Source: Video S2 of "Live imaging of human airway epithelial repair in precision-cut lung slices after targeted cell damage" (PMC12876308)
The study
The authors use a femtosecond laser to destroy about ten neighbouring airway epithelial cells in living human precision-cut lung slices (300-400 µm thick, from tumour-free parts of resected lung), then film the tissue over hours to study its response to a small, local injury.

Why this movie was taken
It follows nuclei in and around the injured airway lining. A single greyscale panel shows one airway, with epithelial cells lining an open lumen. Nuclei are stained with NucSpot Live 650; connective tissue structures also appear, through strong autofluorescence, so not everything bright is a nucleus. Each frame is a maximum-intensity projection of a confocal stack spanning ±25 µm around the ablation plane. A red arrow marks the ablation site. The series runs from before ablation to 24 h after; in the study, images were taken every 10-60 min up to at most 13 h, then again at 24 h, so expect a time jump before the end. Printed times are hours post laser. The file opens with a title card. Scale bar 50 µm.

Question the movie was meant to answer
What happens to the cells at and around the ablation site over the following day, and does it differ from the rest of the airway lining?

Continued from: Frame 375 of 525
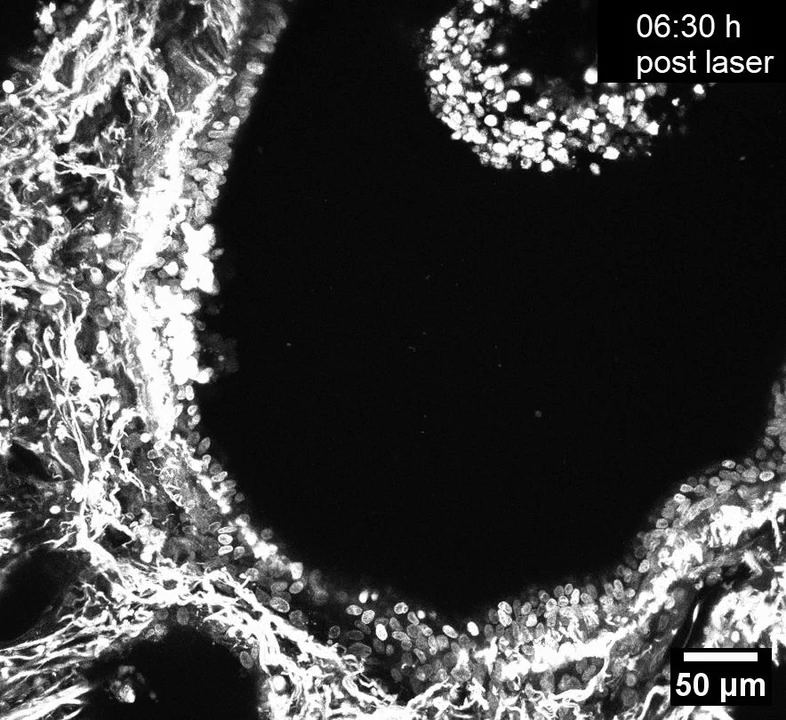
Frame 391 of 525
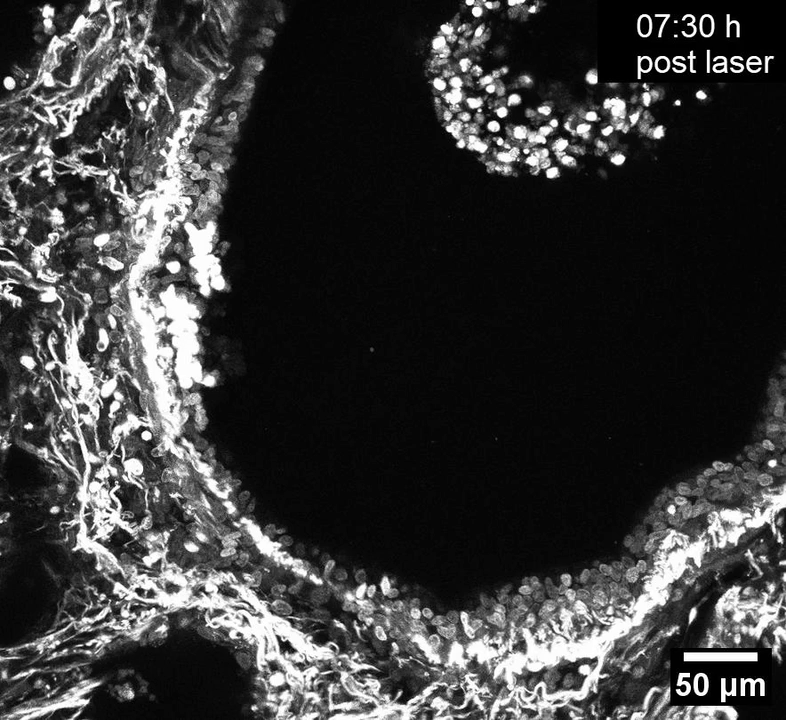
The damaged cells continue to come off the wall as a clump at the upper end, and dim, intact-looking nuclei now lie in the space behind them. The upper cluster has moved about 3 µm further into the lumen relative to the lower one, its lower end leading, and a clearer cleft separates the two. Behind it, a pocket of dim tissue, about 12 µm deep near the flank and 30 µm beside the cleft, contains several nuclei, one stretched across the base of the cleft. Its shape would fit a survivor spreading beneath the corpses, but it cannot be traced from the flank, so it may be a resident basal cell now exposed to view. One brightly stained nucleus remains stranded in this pocket, so lifting is incomplete.

The lower group still hugs the wall, and the patch still spans about 110 µm with nothing shed. Far away, the lining stays crowded and shows no comparable lifting; its continuous autofluorescent band again reflects changed depth, which also makes the gap easier to see.

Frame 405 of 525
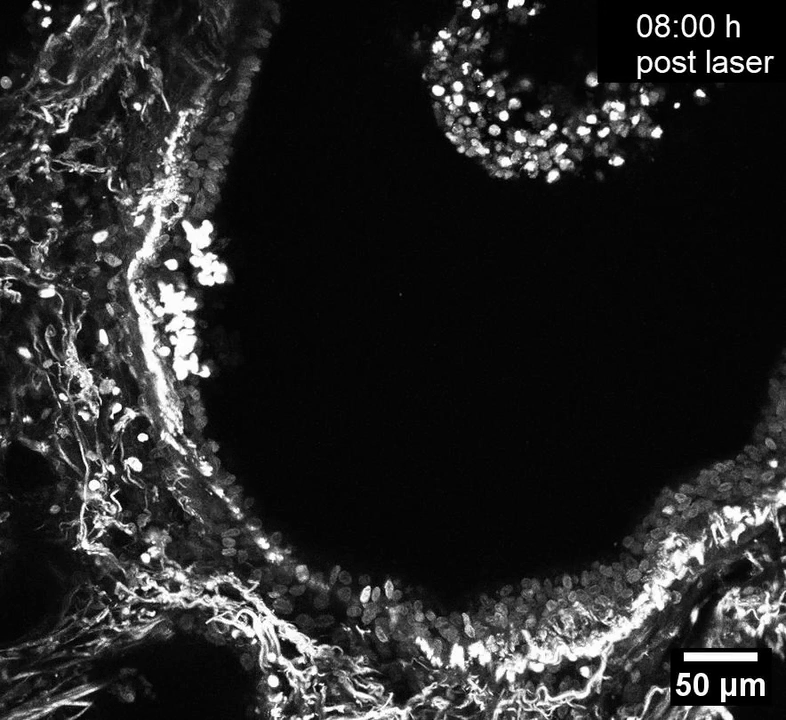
The upper cluster of dead or leaky cells edges another 2-3 µm away from the wall, and its lumenal face now stands just beyond the flanking lining. The cleft from the lower cluster has become a dark gap, so the separation is real, and only the cluster's upper end still meets the flank. The bright nucleus in the pocket behind it is still stranded there.

The lower cluster now also shows a dark strip between most of its nuclei and the matrix. Cells there could be losing their grip, but the autofluorescent band has thinned and dimmed, and distant nuclei are fainter too, so a depth change may simply have removed overlying haze. The same dimming blurs the tissue behind the upper cluster: its dim nuclei, including the stretched one at the cleft base, can no longer be outlined singly, which says nothing about whether they moved.

Survivors still abut the lower edge, where both they and the corpses have shifted slightly along the wall, so they have not clearly gained ground. The patch spans about 105-110 µm with nothing shed, while the distant lining stays crowded and continuous.

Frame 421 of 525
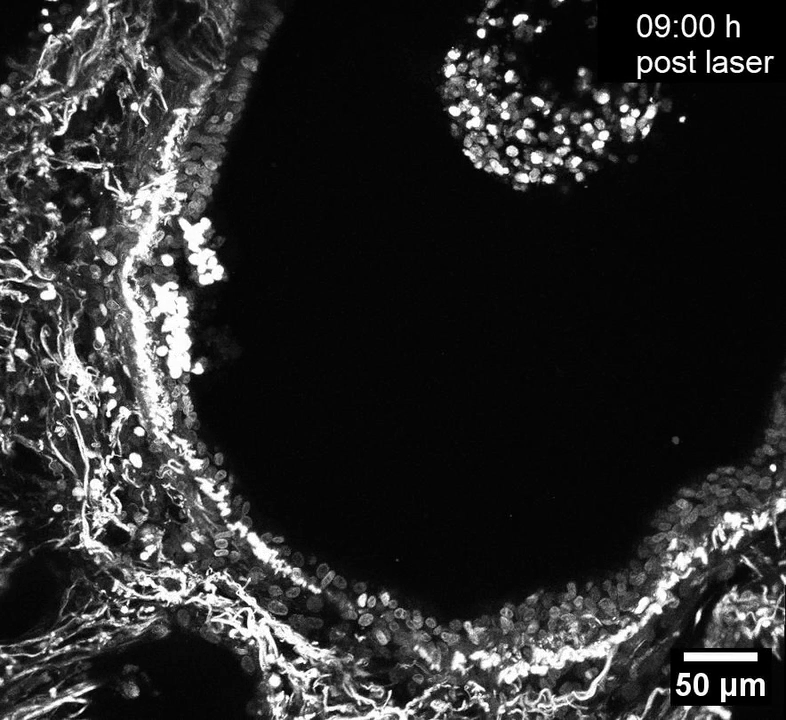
The corpses pause in their outward movement, but the space they left now holds several living-looking cells. Five or six dim, smooth nuclei lie behind the upper cluster, some stretched side by side across the base of the cleft, where only blurred tissue showed an hour ago. They fit survivors spreading in beneath the dead cells or residents of the basal layer reorganising there; sharper sampling may account for part of the gain, since stromal fibres and distant nuclei sharpened too. The stranded bright nucleus still sits among them.

The upper cluster still stands off the wall, and the lower one looks more compact, with its nuclei pressed into a short column. Both have shifted a few micrometres with the underlying matrix, so this is not further lifting. One bright nucleus at the lower end juts into the lumen without detaching.

Below the patch, survivors form a clearer thin row right up to the corpses, with smooth, oval nuclei, consistent with intact cells. They do not visibly pass the edge, and the patch still spans about 105 µm, so covering of the wound base is apparent only behind the upper cluster.

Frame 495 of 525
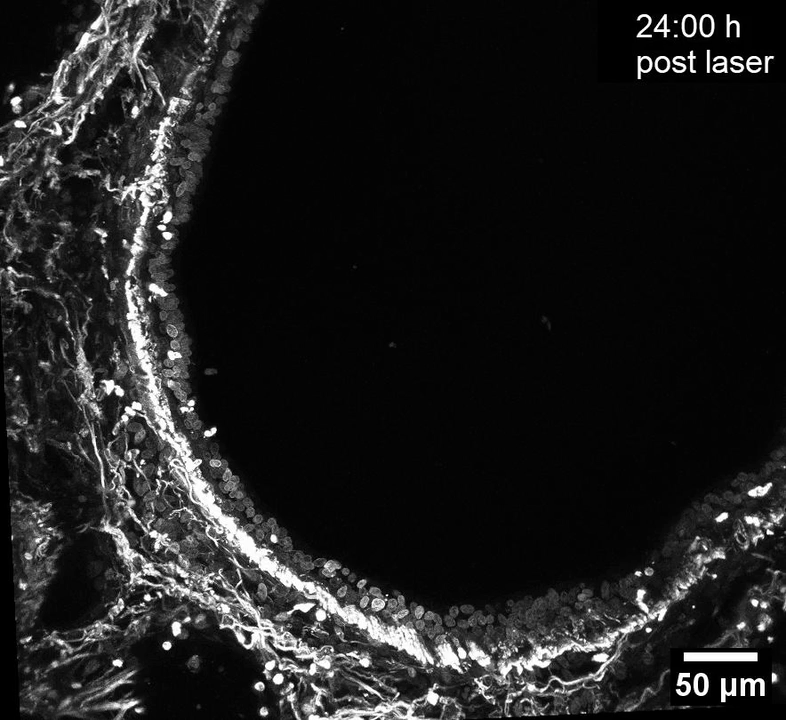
The lining first rebuilds itself beneath the lifted corpses, then clears most of them in the unfilmed gap after 13 h. Between 9 and 13 h the pocket behind the upper cluster fills with roughly ten dim, smooth, often elongated nuclei; the stranded bright nucleus disappears between 10 and 11 h, and a dark gap opens between this new layer and the corpses. By 12-13 h the upper cluster frays into a string of single bright nuclei hanging in the lumen, while the lower one still clings to the wall. Survivors moving in beneath the dead cells fit this sequence, though no nucleus can be traced at hourly intervals, and uncovered basal residents or sharper sampling may add to the count.

At 24 h, dim nuclei one or two deep run unbroken along the formerly damaged 105-110 µm. Matrix to lumen measures about 26 µm, against about 28 µm before the laser, so the wall regained its former thickness and is not left as a flat sheet. Division is possible, but no mitosis is visible. Scattered bright bodies are probably uncleared remnants.

Whether the lower corpses were pushed off, dropped off or washed away is unknown. The distant nuclear mass, already loosening by 13 h, is gone too, and so are many bright stromal nuclei. Recognisable matrix landmarks support the same wall, but not exactly the same depth, so complete closure through the wound is unproven.

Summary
The airway lining is a living sheet over autofluorescent connective tissue; with no blood flow, the slice must repair with resident cells. Before the laser, the target was a continuous band of dim nuclei. Just after it, a notch opened and nuclei along about 110 µm of wall became intensely bright, consistent with leaky or dying cells. These corpses were not shed for at least 13 h, but they did not simply sit still. From about 1 h the ones beside the notch began to leave the matrix, and between 3 and 8 h the upper cluster moved about 16 µm further into the lumen than the lower one, roughly 3 µm per hour. Dim, smooth nuclei occupied the space behind it, about five or six at 9 h and roughly ten by 11-13 h, while the cluster frayed into single nuclei. The lower cluster held on. At 24 h, most bright nuclei were gone and dim nuclei lined the same wall at about its original thickness. Repeated depth and position shifts changed the distant wall too, and complicate nuclear counts.

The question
Largely. The damaged cells lifted slowly, living-looking cells came to lie beneath them, and by 24 h an apparently continuous lining had replaced them. Frame 135 (50 min) shows the damaged patch, frames 301, 375 and 405 (4, 6.5 and 8 h) the progressive lift, frames 452-480 (11-13 h) the layer of dim nuclei behind the corpses, and frame 495 (24 h) the re-covered wall. The response was local: the rest of the airway wall showed no comparable lifting or clump, and the study's uninjured control airway (Video S4) shows none over 8 h, although slice shifts prevent a fair comparison of cell movement. No single survivor can be tracked into the wound, so movement beneath the corpses is a strong inference, not something shown; uncovered basal cells could contribute. Final clearance of the lower cluster was unfilmed, and closure through the wound's full depth is unproven.

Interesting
1. The bright patch held more nuclei than the roughly ten targeted, yet did not widen after 20 min. Bystander damage may be immediate and then contained. I am moderately sure, because depths overlap. Caspase and membrane-leak reporters with unprojected stacks would test it.

2. The lining seemed to cover its base before shedding the dead cells. In cultured kidney monolayers, neighbours seal beneath a laser-killed cell within about 30 min (PMC7810754), and laser-injured mouse airway organoids shed theirs within an hour and close the gap within 24 h (PMC10514509); here the corpses stayed past 13 h. A larger clump without airflow may be slow to leave, or may serve as a temporary plug. The order of events is fairly well supported at the upper cluster, its function a guess. Actin and junction reporters, myosin inhibition, or gentle flow could separate these.

3. A dim nucleus rode on the corpses' lumenal face from 4 to 12 h, and at 24 h some bright bodies lie within the new lining. In the study's other movies, cells labelled as live or CD11b-positive gather on shed debris (Videos S3 and S5), so immune cells may help clear it; neighbours engulfing fragments is another possibility. I am unsure: neither label is present here, and similar bright bodies occur elsewhere. Pre-labelled target cells, with lysosome and macrophage markers, would show where corpses go.

